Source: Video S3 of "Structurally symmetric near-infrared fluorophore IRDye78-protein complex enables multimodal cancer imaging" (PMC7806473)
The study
The authors attach the near-infrared dye IRDye78 and the metal chelator DFO to a small milk protein, alpha-lactalbumin, and study how the complex behaves in cells and in living mice, using fluorescence, optoacoustic and PET imaging.

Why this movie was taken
It is one of two movies (S2 and S3) made to follow the complex inside the body in real time after intravenous injection. An anaesthetised mouse, probably a healthy J:NU mouse, lies in a 34 °C water chamber and is imaged by multispectral optoacoustic tomography (pulsed laser light in, ultrasound out). Each frame is one transverse section through the body. Grey ("Background" scale) is the single-wavelength 680 nm image, used as anatomical reference; green is the signal spectrally unmixed as the injected complex. The matching figure has one series for the kidneys and one for the bladder; from the order, this is probably the bladder-level section, but the caption does not say. No clock or scale bar is visible in the frames supplied.

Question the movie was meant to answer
Where in this section is signal from the complex detected, and does it change over time?

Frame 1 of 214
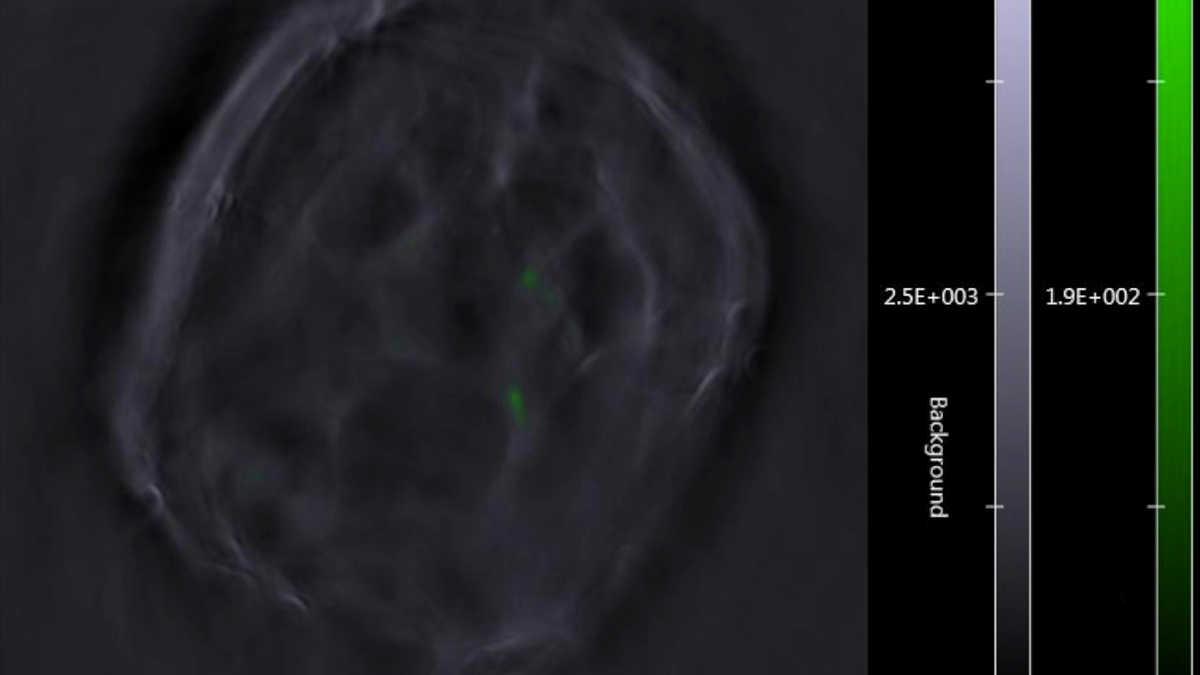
The living system here is a mouse's urinary tract and neighbouring organs, seen in one transverse slice through the trunk, probably at bladder level. Haemoglobin, and melanin where present, absorb the laser pulse and outline blood-rich skin, body wall and organ walls. Urine absorbs little at 680 nm, so a full bladder should look dark inside a thin wall. The large, dark, rounded compartment with a faint rim fits that, although a fluid- or gas-filled gut loop could look similar.

Alpha-lactalbumin is about 14 kDa, small enough to pass the glomerular filter. In general, proximal tubule cells recapture such proteins through megalin and cubilin and break them down, while whatever escapes, intact or as dye-bearing fragments, travels down the ureters to the bladder. The experiment asks whether the injected complex reaches this level, and where it collects.

At this moment the dark compartment holds no detectable complex. Unmixed signal is limited to a small elongated focus on its margin and a few weaker foci in nearby tissue. These could be complex in vessels or a ureter, but haemoglobin or chlorophyll from chow in the gut can be mis-assigned as dye. With no clock, I can't tell whether injection has happened yet, so this frame serves as the starting reference.

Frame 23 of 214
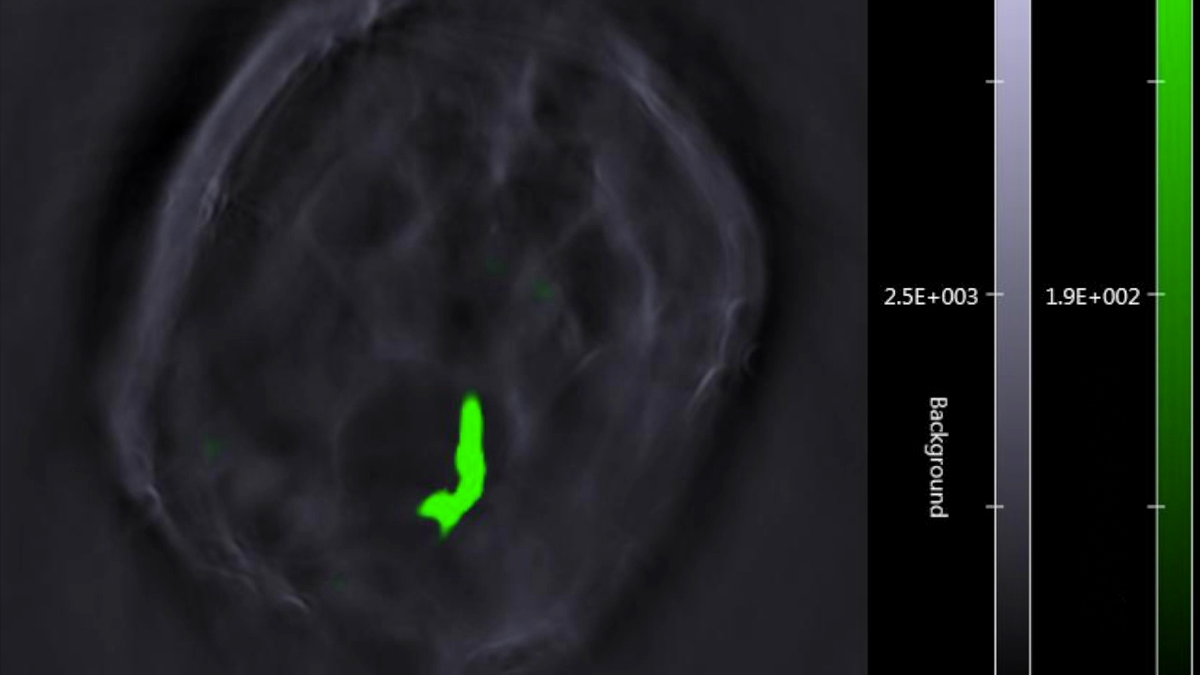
The kidneys now appear to be delivering the complex, or dye-bearing fragments of it, into the bladder. The dark compartment held no detectable signal until a faint streak appeared just inside its wall at frame 19. By frame 23 an intense curved band runs along that side of the lumen and hooks inward at one end, covering roughly an eighth of the lumen. Its narrow shape and sharp edges suggest concentrated urine that has not yet mixed with the older, dye-free urine. Ureters deliver urine in peristaltic boluses, so this is probably one or more recent boluses, although no ureteral opening is visible and the stream's direction can't be read. In the companion kidney movie both kidneys brighten first, between its frames 12 and 19; that is the order renal excretion predicts, if the two series share a time base.

Outside the bladder, one distant focus flares around frame 9, brighter than anything before it, then vanishes before the bladder fills. It could be the injected bolus passing through a vessel, or gut contents or movement mis-assigned as dye. The other foci only flicker, and the one on the bladder margin fades, making it more likely background than a ureter carrying complex. The bladder band saturates the display, so its concentration can't be judged.

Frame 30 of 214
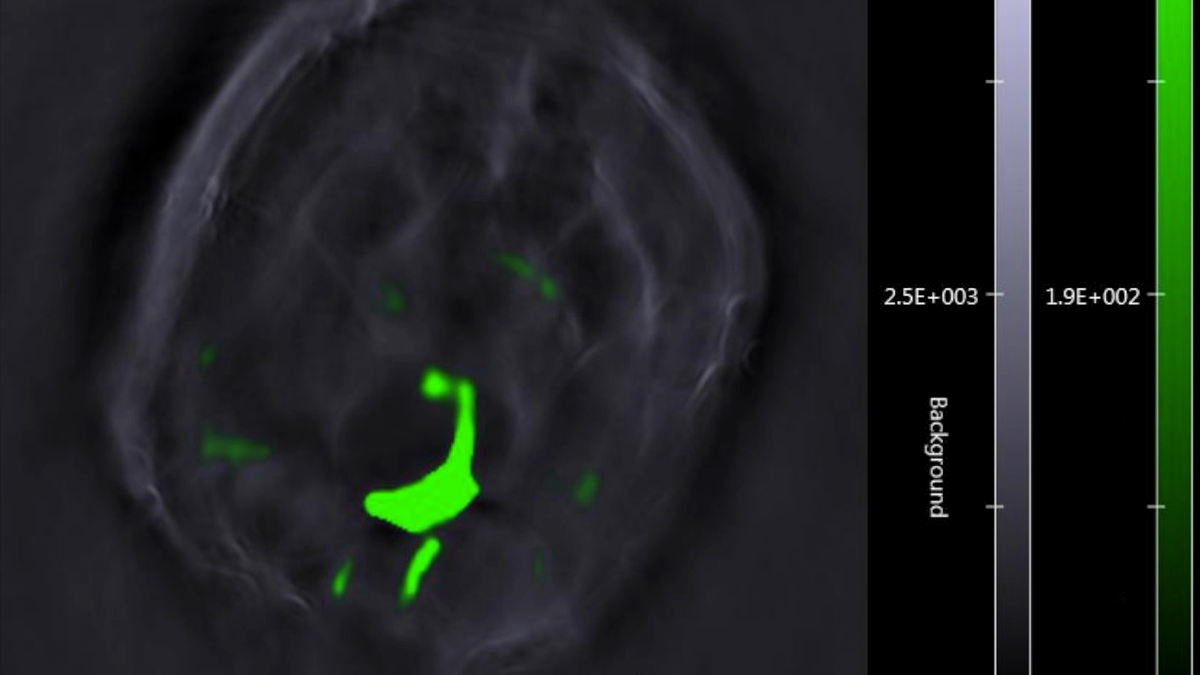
The kidneys are probably still delivering complex or its dye-bearing fragments, and the labelled urine is now pooling along one side of the bladder. The inner hook has broadened into a crescent lining that part of the lumen, while the other arm has thinned and curls toward a new focus near the opposite wall. Most of the lumen is still dark, so mixing remains poor. In the companion kidney movie the kidneys lie toward the opposite side of the body, so the crescent is probably on the ventral side if both series are displayed alike. Denser, concentrated urine may be settling there under gravity, or inflow may be tracking along the wall; whether the mouse lies prone isn't given. The bladder outline hardly changes, and the saturated display can't separate fresh delivery from spreading.

Outside the bladder, two streaks appear beyond the crescent and persist as they strengthen, and several weaker foci also rise. If the streaks are ventral, distal ureters are an unlikely source, since ureters generally open on the dorsal side near the bladder neck. Vessels, or reconstruction or unmixing errors around so strong an absorber, are more likely, so I would no longer exclude a modest rise in tissue or blood.

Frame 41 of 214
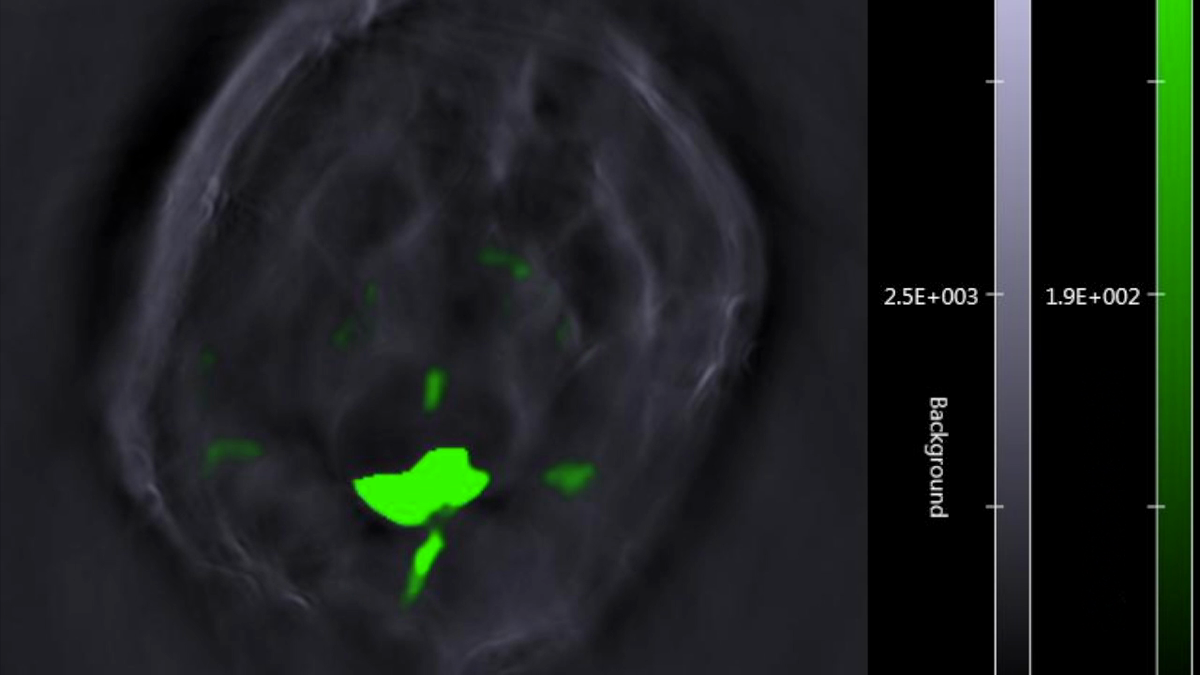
The labelled urine is probably settling into a layer within the bladder. The thin arm along the wall shortens first and parts from the focus near the opposite wall. That focus then dims to a small remnant while the crescent thickens into a bowl-shaped pool across much of one end of the lumen. The labelled area in this section barely grows, so the collapsing arm can account for the thickening without much new urine from the kidneys, although saturation hides any added dye. The pool's surface still carries a hump, so the layer isn't level, and the urine beyond it stays largely dye-free. A plume collapsing toward one side favours settling of denser urine over inflow simply tracking along the wall, although labelled urine could also have moved out of this section.

Outside the bladder, the smaller streak fades while the larger one persists but weakens along part of its length. A focus beside the bladder strengthens, but others fluctuate without a shared rise, giving little support to general accumulation in blood or tissue. Vessels and reconstruction errors remain possible sources.

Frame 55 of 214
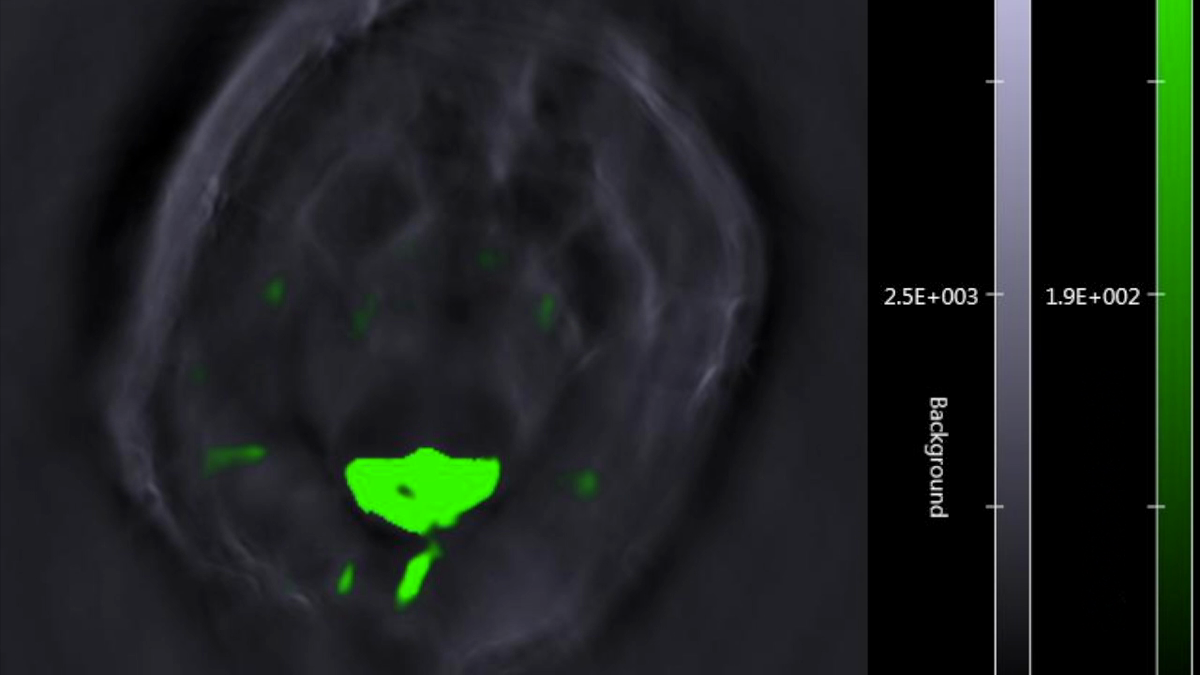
The bladder's labelled urine now forms a clearer layer, and the kidneys are probably still adding to it. The pool widens until it spans the lumen from wall to wall, enlarging by nearly half in this section, and its shoulders rise nearly level while a central hump stays at about the same height. A near-flat boundary against dye-free urine is what dense, concentrated urine makes when it settles under lighter urine, so this strengthens the settling explanation. The hump may mark labelled urine still entering or rising through the layer, but no ureteral opening is visible. The remnant near the opposite wall disappears early, leaving the upper lumen dye-free. The bladder does not visibly enlarge, so spreading or flow from neighbouring planes could also contribute.

Beyond the pool, the persistent streak thickens and the smaller one returns and strengthens. Their growth alongside the pool fits reconstruction error around a strong absorber; vessels remain possible, and distal ureters less so if this is the ventral side. More distant foci merely flicker. The small gap in the pool is probably an unmixing failure, not dye-free urine.

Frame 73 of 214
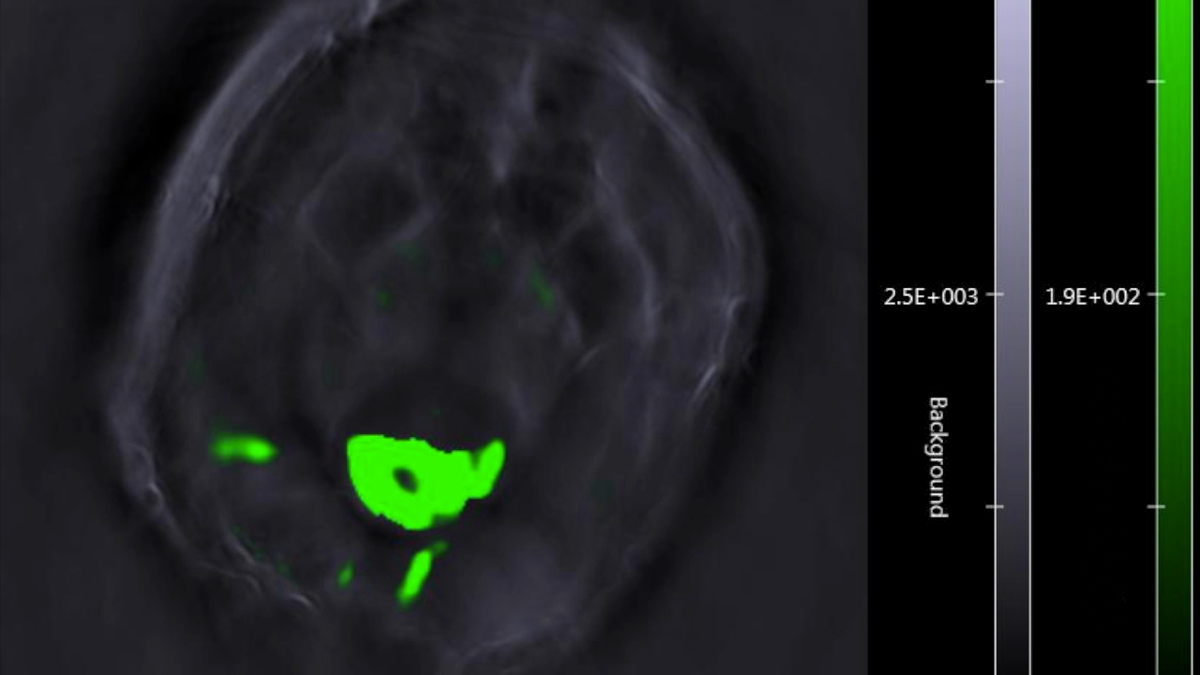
The bladder is holding its labelled urine, and the kidneys are probably still adding to it. The layer deepens gradually: its surface rises along one side wall until the old central hump is absorbed, while a spur climbs the opposite wall and becomes partly separated by a notch. Dense urine settling undisturbed should level out, so this uneven surface suggests that inflow along the wall or slow circulation is stirring the layer. Movement from neighbouring planes could do the same. The upper lumen stays almost dye-free, so mixing is still limited.

The gap within the pool widens early and then stays in place. That favours an unmixing failure where strong absorption distorts the dye's spectrum, over a pocket of dye-free urine that should drift or mix.

Outside the bladder, the larger streak persists, but the smaller one fluctuates and ends weaker, so neither keeps pace with the deepening pool in this stretch. The focus beside the bladder brightens only in the latest image, while the more distant foci mostly fade, giving no sign of a general rise in blood or tissue.

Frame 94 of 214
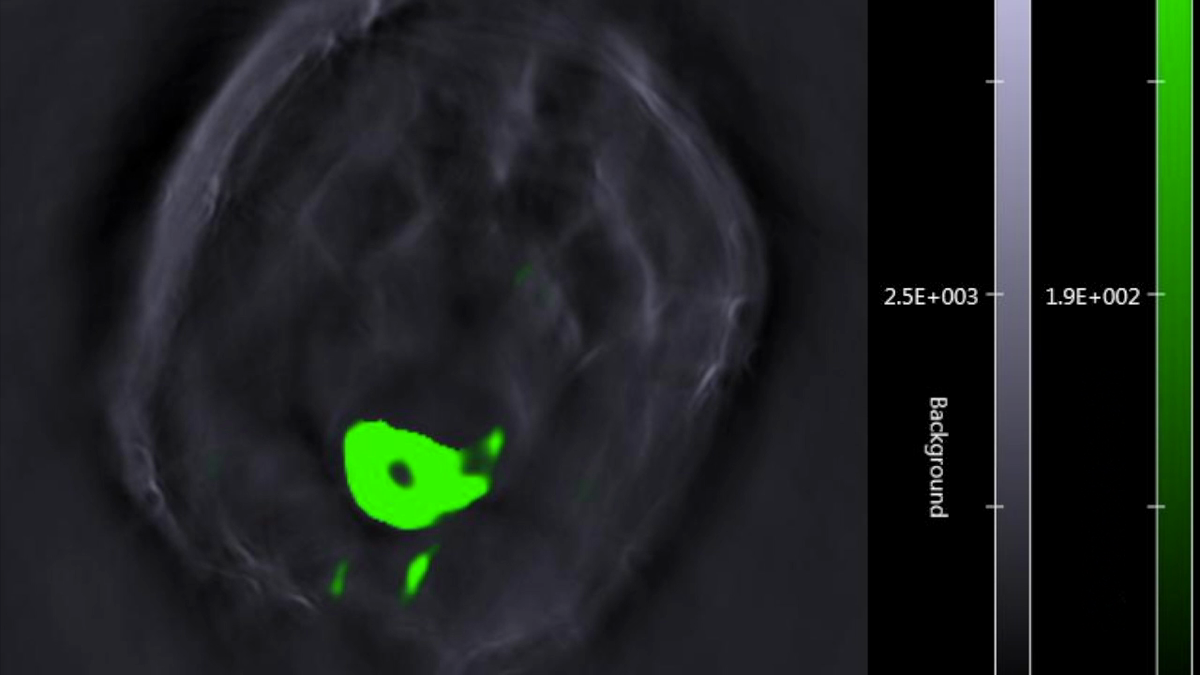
The bladder is still retaining its labelled urine, but that urine is being redistributed rather than settling flat. The layer climbs along one side wall, leaving its surface sloping toward the opposite wall. There, the spur first fuses with the pool; later a dim gap opens at its base over a few images, and the spur shrinks to a small tip. A slope this persistent weakens the simple picture of dense urine levelling under gravity. Continued inflow along the higher side, with slow circulation, is a better guess. The dim gap could be less-labelled urine moving in, or unmixing failing beside a strong absorber, as probably happens in the fixed central gap.

The focus beside the bladder vanishes soon after its brightening, so the late rise I noted was transient and not accumulation. A faint patch on the opposite side also comes and goes. The larger streak persists while the smaller one fluctuates, so blood and tissue still show no sustained rise.

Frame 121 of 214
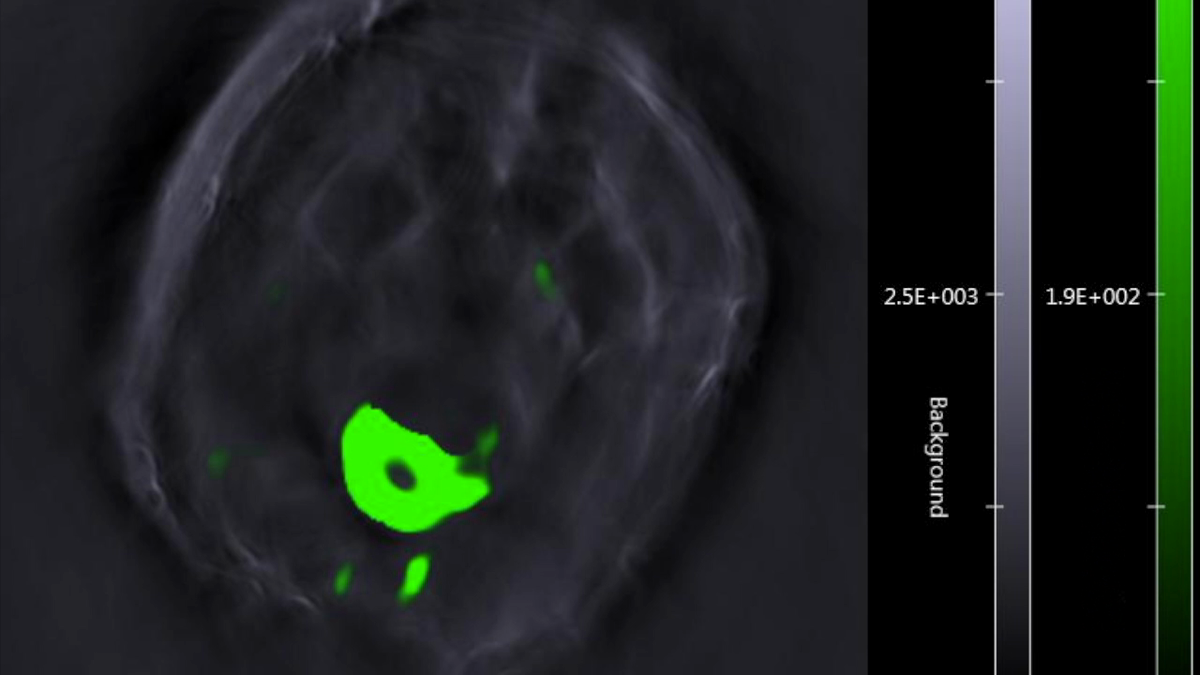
The bladder is still holding labelled urine, and a slow circulation is probably carrying it further up one side wall. The layer's high edge climbs steadily into a peak against that wall, while its surface sinks slightly toward the opposite side and becomes concave. Opposite changes at the two sides point to redistribution more than simple filling, although inflow along the rising side could drive both. Urine drifting in from neighbouring planes could look the same.

The spur on the opposite wall keeps its place but dims gradually, consistent with dilution or with labelled urine leaving this section. The dim gap at its base persists. The central gap stays put and enlarges slightly; if it is an unmixing failure, dye there may still be concentrating, but saturation hides this.

Outside the bladder, the larger streak holds and the smaller one fluctuates. A distant focus brightens only at the end and a faint patch flickers, so tissue and blood still show no sustained rise.

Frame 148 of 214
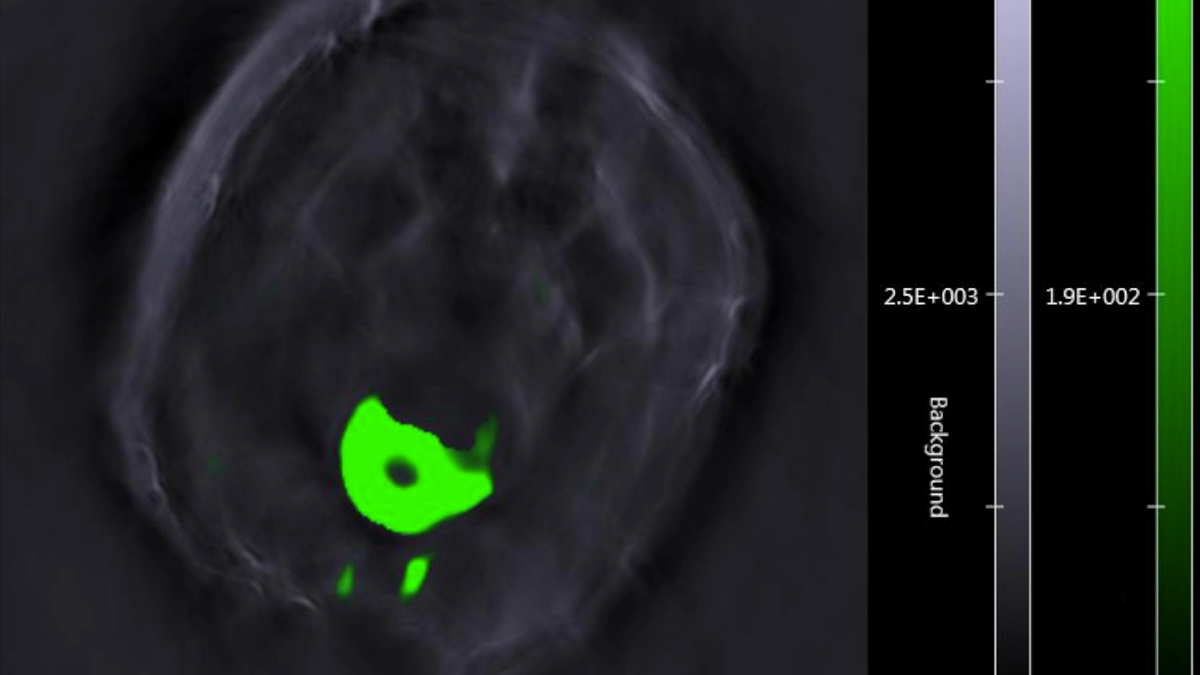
The bladder is still retaining its labelled urine, and the redistribution has slowed to a small gain that may come from continuing kidney output. The layer's peak climbs slightly further up its side wall, and the pool's far corner and base edge out a little. Because the surface near the spur no longer sinks noticeably, this stretch fits slow filling somewhat better than the circulation I favoured last time, though spread from neighbouring planes could look the same.

Across from the peak, the spur fades a little more while the dim zone at its base broadens into a faint bridge to the pool. Labelled urine is probably mixing there with dye-free urine, although weak unmixing beside the saturated pool remains possible. The upper lumen stays almost dye-free, and the central gap holds its place and size.

The distant focus that had brightened dwindles through flicker, so it was transient. The larger streak persists and the smaller one fluctuates, with no sustained rise in tissue or blood.

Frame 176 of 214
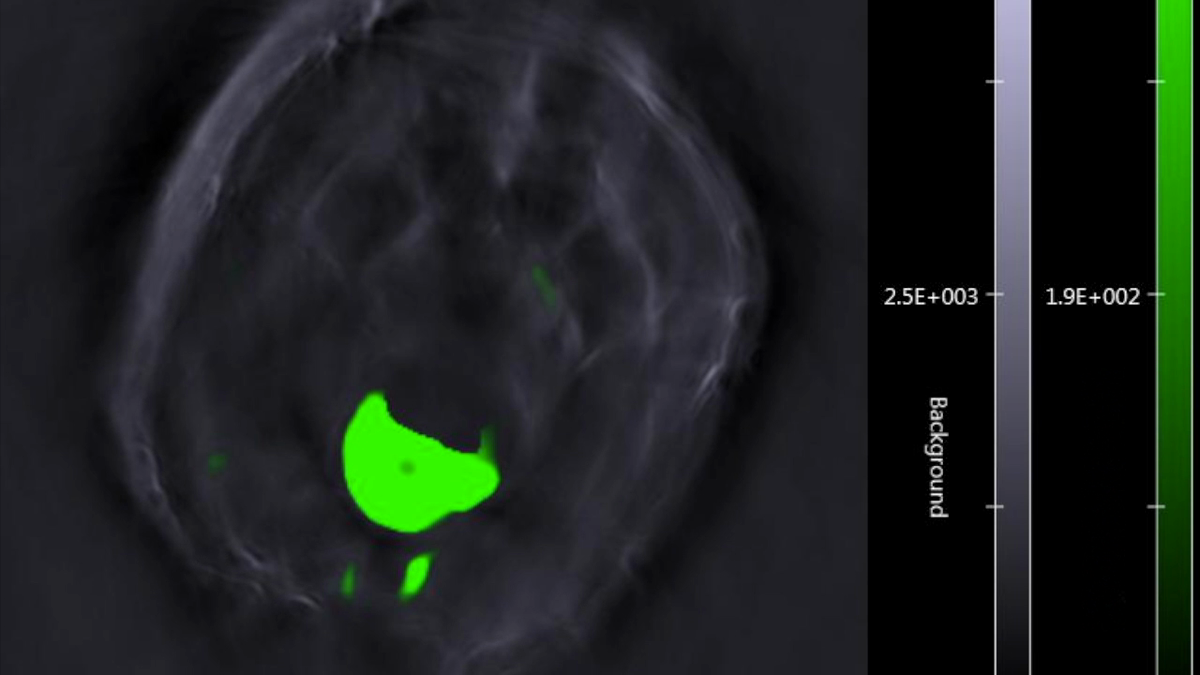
The bladder still holds its labelled urine, which is evening out across this section, probably through slow mixing with some continuing kidney output. The dim zone at the base of the spur fluctuates at first, then fills and joins the pool, leaving only a thin, faint tip of the spur against the wall. The surface now runs in a smoother slope from the peak, which barely moves, to a fuller corner on the opposite side. The upper lumen stays almost dye-free.

The central gap, long fixed in place, shrinks unevenly to a dim spot; its filling makes up most of the pool's gain in area here. If strong absorption was defeating the unmixing there, its closure suggests that local dye is becoming less concentrated as it spreads. This weakens my earlier suggestion that dye there was still concentrating. A dye-poor pocket filling in is again plausible.

Beyond the bladder, the larger streak persists. The smaller one stays brighter than in the previous stretch until it dips in the latest image, a change more likely tied to the strong absorber beside it, or to a vessel, than to a general tissue rise. A distant focus brightens late, but it flared more strongly before any dye reached the bladder, so this is not evidence of tissue accumulation.

